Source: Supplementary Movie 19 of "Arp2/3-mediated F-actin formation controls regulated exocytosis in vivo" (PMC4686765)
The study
The authors film secretory granules in salivary glands of late third-instar Drosophila larvae, dissected and kept alive in culture. They use fluorescent markers, drugs and RNAi to ask what actin and the proteins that build it do during secretion. The granules are large (3–8 µm) and filled with mucin-type glue proteins, which are released at the apical membrane into the gland lumen.

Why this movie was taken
It is part of the RNAi tests. Arp3, a subunit of the Arp2/3 complex that nucleates branched actin, is knocked down in the gland. The only marker is Sgs3-GFP, a tagged cargo protein, shown in white/grey; membranes and actin are not labelled. This is the full imaging frame of the recording; Supplementary Movie 18 shows the same recording in a closer view. Single panel, no structures labelled. The printed clock runs from 00:00:00 to 00:59:10 (read as h:min:s), about 10 s per distinct frame. Scale bar 5 µm.

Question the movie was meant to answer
When Arp3 is knocked down, what happens over time to secretory granules and their cargo at the apical membrane?

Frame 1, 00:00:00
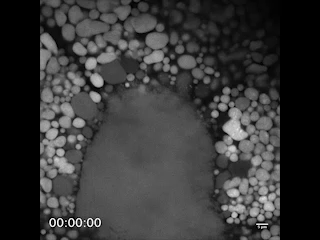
This is a secretory epithelium wrapped around the gland lumen: larval salivary cells packed with Sgs3-GFP granules, their apical surfaces facing a broad pool of glue already secreted. Normally, a granule fuses with the apical membrane and opens a pore. Actin and myosin then assemble on its membrane, helping to drive out the viscous mucin and fold the granule membrane into the cell surface. Arp2/3 builds branched actin, so knocking down Arp3 tests whether fused granules can still empty and collapse without a normal supply of it.

Secretion has evidently begun, since the lumen holds diffuse cargo, dimmer than most stored granules and so probably diluted and hydrated. Most cytoplasmic granules remain bright and compact. Several compartments near the lumen, however, are evenly dim, close to lumen brightness or below, and the largest reach about 10 µm, beyond the usual granule range. They are probably granules that fused, exchanged contents with the lumen and swelled instead of collapsing. Unfused, cargo-poor compartments could look similar, and with no membrane or actin marker a pore cannot be seen. Bright, irregular bodies deeper in the cells may be granules merging or just tightly packed. One frame cannot show whether the dim compartments persist; their fate is the thing to follow.

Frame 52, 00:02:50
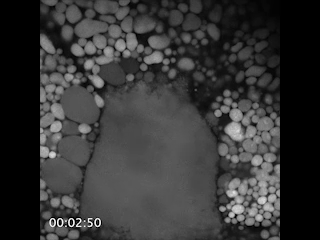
Three dim compartments beside the lumen, all on the same flank, are ballooning rather than collapsing. Over about three minutes they enlarge steadily, one from roughly 10 to 16 µm across and the other two to about 13 and 17 µm, pressing against each other and against the apical border, which straightens and bows into the lumen. They stay near lumen brightness as they grow. Water entering a sealed granule should have diluted its Sgs3-GFP severalfold, so this favours fused granules taking in lumen contents through open pores, though fusion with other compartments could also add cargo.

Lumen pressure probably inflates membranes that lack enough branched actin to resist it and squeeze cargo out. Neighbouring stored granules stay bright and compact, so swelling is selective. The dim pair at the lumen's closed end persists without comparable growth; the darker member may not share cargo with the lumen. Some focus shift affects apparent size elsewhere, but not this progressive growth.

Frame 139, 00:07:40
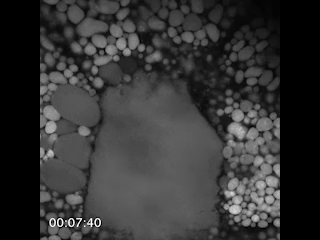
The swollen compartments have nearly stopped inflating, yet none of the three has collapsed. The one nearest the closed end lengthens to about 24 µm, mostly before clock 00:05:10, then holds its size; its two companions gain little. It stays at lumen brightness, while the one farthest from the closed end slips to about 15% below it, so exchange with the lumen is probably no longer equally free in all three. In control glands actomyosin squeezes out the contents in about two minutes (PMC10501449), so this persistence fits a failure to expel membrane and cargo. Inflation probably stalls as pressures equalise and packed neighbours, or a limited membrane supply, resist further stretching.

A small stored granule behaves differently. Wedged between the largest compartment and the lumen, it loses most of its Sgs3-GFP in place within about 15 seconds (00:03:20–00:03:35), while its neighbours stay sharp. It probably discharged, into the lumen or the swollen compartment, though a slip out of plane remains possible. The darker member of the dim pair stays below half of lumen brightness, so it is probably sealed off. Granules lost beyond the closed end blur gradually, suggesting tissue drift rather than secretion.

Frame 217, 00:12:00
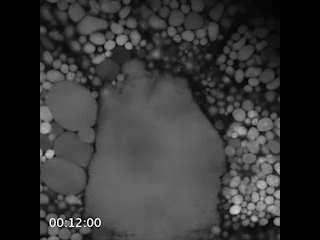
A stored granule on the swollen flank fuses and joins the stalled group. Wedged at the apical border between two ballooned compartments, it fades slowly from clock 00:09:45, then flares at about 00:11:40, rounds up to about 1.5 times its width and falls to lumen brightness by 00:12:00. Acidity quenches Sgs3-GFP in mature glue granules (PMC9813115), so the flare is probably the granule neutralising as a pore opens, followed by swelling and mixing instead of collapse. Whether the pore leads to the lumen or to an adjoining compartment cannot be seen.

The largest compartment has resumed inflating, so its earlier halt was only a pause. It widens from an oval into a rounder body and brightens slightly, suggesting that it receives cargo as well as fluid, perhaps from fusing granules. At the closed end, a rounded pocket close to lumen brightness emerges from about 00:09:15, probably another fused granule; a faint border already sets it off from the lumen.

The brighter member of the nearby dim pair, never quite at lumen level, darkens further to about two-thirds of it. Free exchange with the lumen is therefore unlikely; dilution or re-acidification behind a closed pore, or a focus shift, could explain it.

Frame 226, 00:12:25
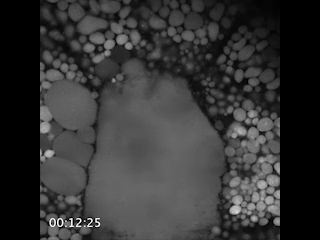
The lumen clears a small burst of cargo while the ballooned compartments hold on to theirs. A brighter, blurred patch of Sgs3-GFP lies just inside the apical border near the closed end at 00:12:00, and is absent a few seconds before and after. This is probably a puff from a granule discharging nearby, mixing into the diluted glue, so some cargo may still leave quickly despite Arp3 knockdown; a granule crossing the focal plane could look the same. A tiny granule close by brightens over about 15 seconds and then stays bright. The surrounding tissue hardly moves, so this granule probably moved into view on its own, or neutralised without emptying.

The newly swollen compartment wedged between its larger neighbours keeps fading without clear growth, from lumen level to about 85% of it, and ends level with the dim middle compartment. It is thus losing signal below what exchange with the lumen alone would give. The middle compartment is a better candidate partner, though water entry could also dilute it. The three largest compartments neither collapse nor measurably expand in these 25 seconds.

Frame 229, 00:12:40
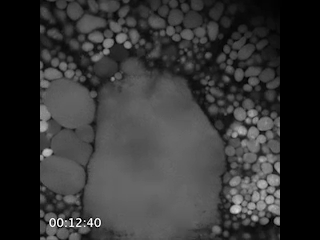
The swollen compartments hold their cargo and size over these 15 seconds, with no new collapse or discharge visible. In one step between 00:12:30 and 00:12:40 the flank bearing them shifts by roughly 0.6 µm, outward and toward the closed end, and the tissue beyond the closed end moves with it, while the opposite lumen wall moves only about 0.2 µm. Ballooned compartments, the dim pair and bright stored granules shift together, so this is movement of the tissue, not granules inflating. The lumen widens slightly in this plane, perhaps because the epithelium relaxes or yields to lumen pressure, though a small tilt or focus change is as likely: some granules beyond the closed end sharpen in the same step.

The newest compartment, wedged between its larger neighbours, keeps its width and brightness, below the lumen and close to the middle compartment, so its fast loss of Sgs3-GFP has levelled off. The bright tiny granule near the closed end also persists, moving with its neighbour, which fits a stored granule rather than one discharging.

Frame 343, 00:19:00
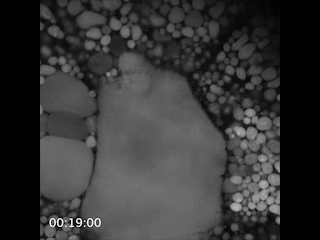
One swollen compartment takes over the flank: the one farthest from the closed end grows about 1.6-fold in height, to about 27 µm, and brightens to lumen level by 00:15:05, then holds it while growing. Simple water uptake would dim it, so it is probably gaining Sgs3-GFP, through a pore from the lumen or by fusing with other granules. It pushes the apical border into the lumen and flattens its neighbours.

Both of those lose signal. The middle compartment is squeezed into a shallow block and darkens steadily, from about 80% to 65% of lumen level; the one nearest the closed end drops to about 85%. Free exchange with the lumen, proposed earlier for all three, no longer fits these two. Their pores may have closed, with water entering or the contents turning acidic again and quenching GFP. The newest wedged compartment shrinks to a blurred remnant, by late collapse, merger or displacement, and a bright granule appears beside it.

The closed-end pocket rounds and brightens without emptying. On the opposite apical border, a small granule flares at about 00:17:15, swells to about 7 µm and dims below lumen level by 00:18:00: another fusion that ends in swelling rather than collapse.

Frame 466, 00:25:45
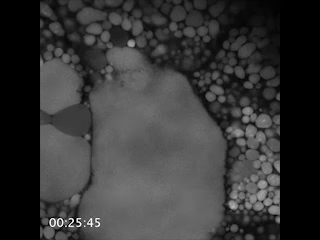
Fluid-filled compartments are abruptly reconnecting to cargo, and one begins to lose tension. The swollen compartment nearest the closed end stays dimmer than the lumen until 00:21:20, then reaches at least lumen level by 00:22:25 with little change in size. It probably opened or reopened a pore, or fused with a cargo-rich compartment out of plane. Its continuous free exchange with the lumen, suggested earlier, now looks unlikely. It then draws back from the apical border and its lumen-facing edge turns scalloped, perhaps slack or weakly contracting membrane; it does not collapse.

The middle compartment stays dark, so it is probably still sealed, and bulges into the vacated space, displacing or absorbing the wedged remnant. At the closed end, a second lobe joins the pocket and the partition between them fades by 00:24:40, suggesting compartment-to-compartment fusion. On the opposite flank, a dark compartment gives way to a wider, brighter one after 00:23:30, probably another fusion. Many stored granules remain compact.

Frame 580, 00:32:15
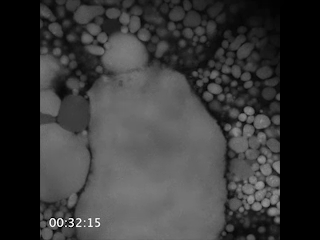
The swollen compartment nearest the closed end is now being pinched rather than inflated. From its scalloped, lumen-facing edge, a ragged fold of cytoplasm pushes inward after 00:26:50 and by 00:31:05 cuts it into two lobes in this plane; the outer lobe then blurs. Such local, ragged infolding suggests contraction, perhaps actomyosin built by residual Arp2/3 or formins, though slack membrane buckling could look similar. The middle compartment rounds up beside it without brightening, so it stays sealed while gaining room.

The closed-end pocket instead grows about 1.6-fold in height into a smooth, tense body, with a spurt between about 00:27:10 and 00:28:30. It stays about 13% brighter than the lumen, so it gains cargo along with fluid, probably by fusing with granules. A border now clearly separates it from the lumen, so any pore must be narrow. The adjacent dim compartment shrinks out of view.

On the opposite flank, a granule brightens around 00:29:00–00:30:00, then widens and dims, and another bright granule abruptly gives way to a dimmer, wider one at about 00:31:35. Both probably fused and swelled, so secretion continues without efficient emptying.

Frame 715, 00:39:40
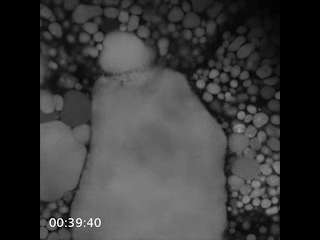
The pinched compartment nearest the closed end keeps breaking down. Its outer lobe fades from this plane, while the inner one turns scalloped by 00:34:40 and is cleft in two by 00:35:55, both pieces staying about as bright. Cargo is being partitioned rather than diluted, consistent with slow, uneven contraction, though buckling or folds out of plane remain possible. The dark middle compartment keeps its size and low signal.

Several new fusions end in swelling. A near-lumen-bright wedge between the dark and largest compartments, faintly outlined from about 00:33:00, enlarges after 00:36:40; the tiny bright granule beside it vanishes by 00:39:00, perhaps adding its cargo. A granule at the largest compartment's far end flares at about 00:36:40, swells, drops to its neighbours' level within ten seconds and persists. On the opposite flank a granule flares at 00:35:35–00:37:05, then a wider, dimmer body replaces it. Opening a pore probably neutralises the acidic granule, briefly raising GFP fluorescence before dilution.

One fused granule does empty: the body that swelled there at about 00:31:35 shrinks and is gone by 00:33:20 while neighbours stay sharp. The closed-end pocket enlarges slightly without emptying.

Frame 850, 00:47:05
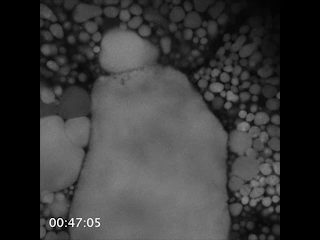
The pinched compartment nearest the closed end keeps losing volume: its two cleft pieces shrink slowly over seven minutes without dimming much, so cargo is leaving or moving out of plane rather than being diluted. This fits slow, uneven contraction, far from the brisk emptying of normal granules. The dark middle compartment beside it holds size and low signal, apparently still sealed.

The wedged compartment inflates steadily, about 1.5-fold in width, and rises slightly to lumen brightness, so it is probably gaining Sgs3-GFP as well as water. It indents the largest compartment, whose far end draws back while granules occupy the space there. That giant may be yielding membrane or pressure, though a slight focus change could contribute.

On the opposite flank, a small granule at the apical border opens: it flares for about ten seconds at 00:46:20, widens from about 3 to 5 µm by 00:46:45 and dims, then begins to shrink and deform by 00:47:05. Nearby, a dim compartment rounds up, regains a little signal around 00:44:30 and ends level with its fading neighbour. They may exchange cargo through a narrow pore, but a border remains visible. The closed-end pocket still has not emptied.

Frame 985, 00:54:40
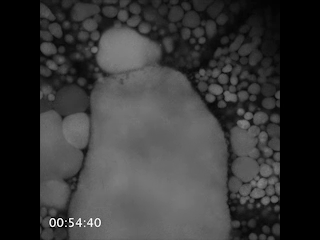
Two granules now seem to complete secretion despite Arp3 knockdown, both on the flank opposite the giant compartments. The one that flared at 00:46:20 shrivels and is gone by about 00:48:30. A second, dim granule near the apical border then brightens sharply between 00:49:25 and 00:49:40, dims and widens from about 5.5 to 7 µm by 00:51:30, and shrinks away from about 00:52:05 to 00:53:00. Neighbours stay sharp, so each probably opened a pore, exchanged cargo and collapsed within about two to four minutes. Residual Arp2/3 or other nucleators may be enough here; granules can also collapse without actomyosin, more often after Arp3 knockdown (PMC10501449).

Swelling still dominates elsewhere. Beside the giant, two stored granules lose their outlines into one ballooned compartment by 00:49:15, suggesting compound fusion. The giant's far end continues to recede, and the giant dims by about 12% while the wedged compartment remains brighter, so they do not exchange cargo freely. The pinched compartment has shrunk to a small remnant. The dark compartment keeps roughly its size and low signal, and the closed-end pocket persists, slightly larger.

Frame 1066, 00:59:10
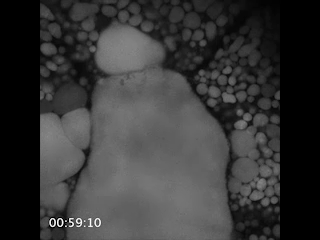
The giant compartment abruptly gains cargo and appears to gain pressure. It is dimmer than its wedged neighbour until 00:55:25, then rises by about a fifth by 00:57:10 and levels off. Its lumen-facing part only reaches lumen level, but the part deeper in the cell goes well above it, so the lumen cannot easily be the only source; fusion with a cargo-rich granule or compartment beyond this view is more likely. Both parts rise together, and the inner part was already the brighter one, so the new Sgs3-GFP appears to spread through the compartment within the minute or two it takes to arrive, rather than lingering at an entry site.

The wedged compartment, which had bulged into the giant, is now squeezed into a teardrop as their shared border straightens, so the pressure difference has probably lessened or reversed. It keeps its brightness and the border persists, so the two have not merged. The giant's lumen-facing shoulder also pushes outward.

The dark compartment stays dim and apparently sealed. The closed-end pocket enlarges slightly without emptying, and the opposite flank's swollen compartments persist. After an hour of Arp3 knockdown, fusion continues, but most of these swollen compartments retain cargo instead of collapsing.

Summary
Salivary gland cells store mucin glue in large granules that fuse with the apical membrane. Normally, actomyosin then squeezes out the cargo and folds the granule membrane into the cell surface. With Arp3 knocked down, fusion apparently continues, but emptying is unreliable. By 00:02:50 three dim compartments beside the lumen were ballooning. They stalled around 00:07:40, then diverged. One grew to about 27 µm in height by 00:19:00 and gained cargo again after 00:55:25. Another darkened gradually, from about 90% of lumen level at 00:07:40 to 65% by 00:18:00, and stayed dim, probably sealed. The third dimmed, regained Sgs3-GFP by 00:22:25, then was cleft and shrank to a remnant by 00:54:40. The closed-end pocket grew from about 10 µm at 00:12:00 to almost 30 µm at 00:59:10 without emptying. Single granules flared for seconds to a minute or so, then widened and dimmed, for example at 00:11:40, 00:17:15, 00:36:40 and 00:46:20. Most of these stayed swollen for minutes, but three small ones on the flank opposite the giants shrank away within about two to four minutes (00:31:35, 00:46:20, 00:49:40). Many granules remained compact and stored throughout.

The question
The movie answers this partly. Granules still appear to fuse when Arp3 is reduced, but many of the resulting compartments swell, retain Sgs3-GFP, and probably merge instead of collapsing within minutes. The frames at 00:12:00, 00:19:00, 00:39:40 and 00:59:10 show this best: the flank giant and closed-end pocket persist and enlarge. This fits a role for Arp2/3-built branched actin in stabilising fused granules and expelling cargo. The requirement does not look absolute, since at least three small granules probably emptied and one giant slowly shrank. Residual Arp3 or other nucleators could explain this. In other work, Arp3 knockdown made pores unstable: resealing after brief fusion rose from 23% to 50% of events, and collapse without actomyosin from 6% to 27% (PMC10501449). Without membrane or actin labels, pores and missing actin are inferred here, and this recording contains no control gland.

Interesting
First, adjacent swollen compartments hold different Sgs3-GFP levels for many minutes; the dark one falls to about 55% of lumen level. Pores may close again or stay very narrow, after which water entry could dilute the cargo or acidification could quench the GFP, as it does in mature granules (PMC9813115). The difference is clear, the cause only moderately likely. A fluorescent dextran in the lumen, with photobleaching of single compartments and a pH-insensitive cargo tag, would test exchange.

Second, the closed-end pocket and the deeper part of the giant end about a fifth brighter than the lumen, so the lumen cannot easily have supplied all their cargo. Granules may fuse with already swollen compartments, making actin a barrier to compound fusion. I am moderately confident; depth and focus could contribute. Membrane-labelled volume imaging and photoactivated Sgs3 in single granules would show mixing.

Third, one giant became scalloped, was cleft, and shrank over roughly half an hour (about 00:25:45–00:54:40). Leftover or formin-built actomyosin may contract it unevenly; a companion recording of actin after Arp3 knockdown (Supplementary Movie 20) shows actin in uneven patches around a swollen compartment. Confidence is low, since slack membrane could buckle. Imaging actin and myosin during infolding, then inhibiting Rho kinase or formins, would distinguish these.

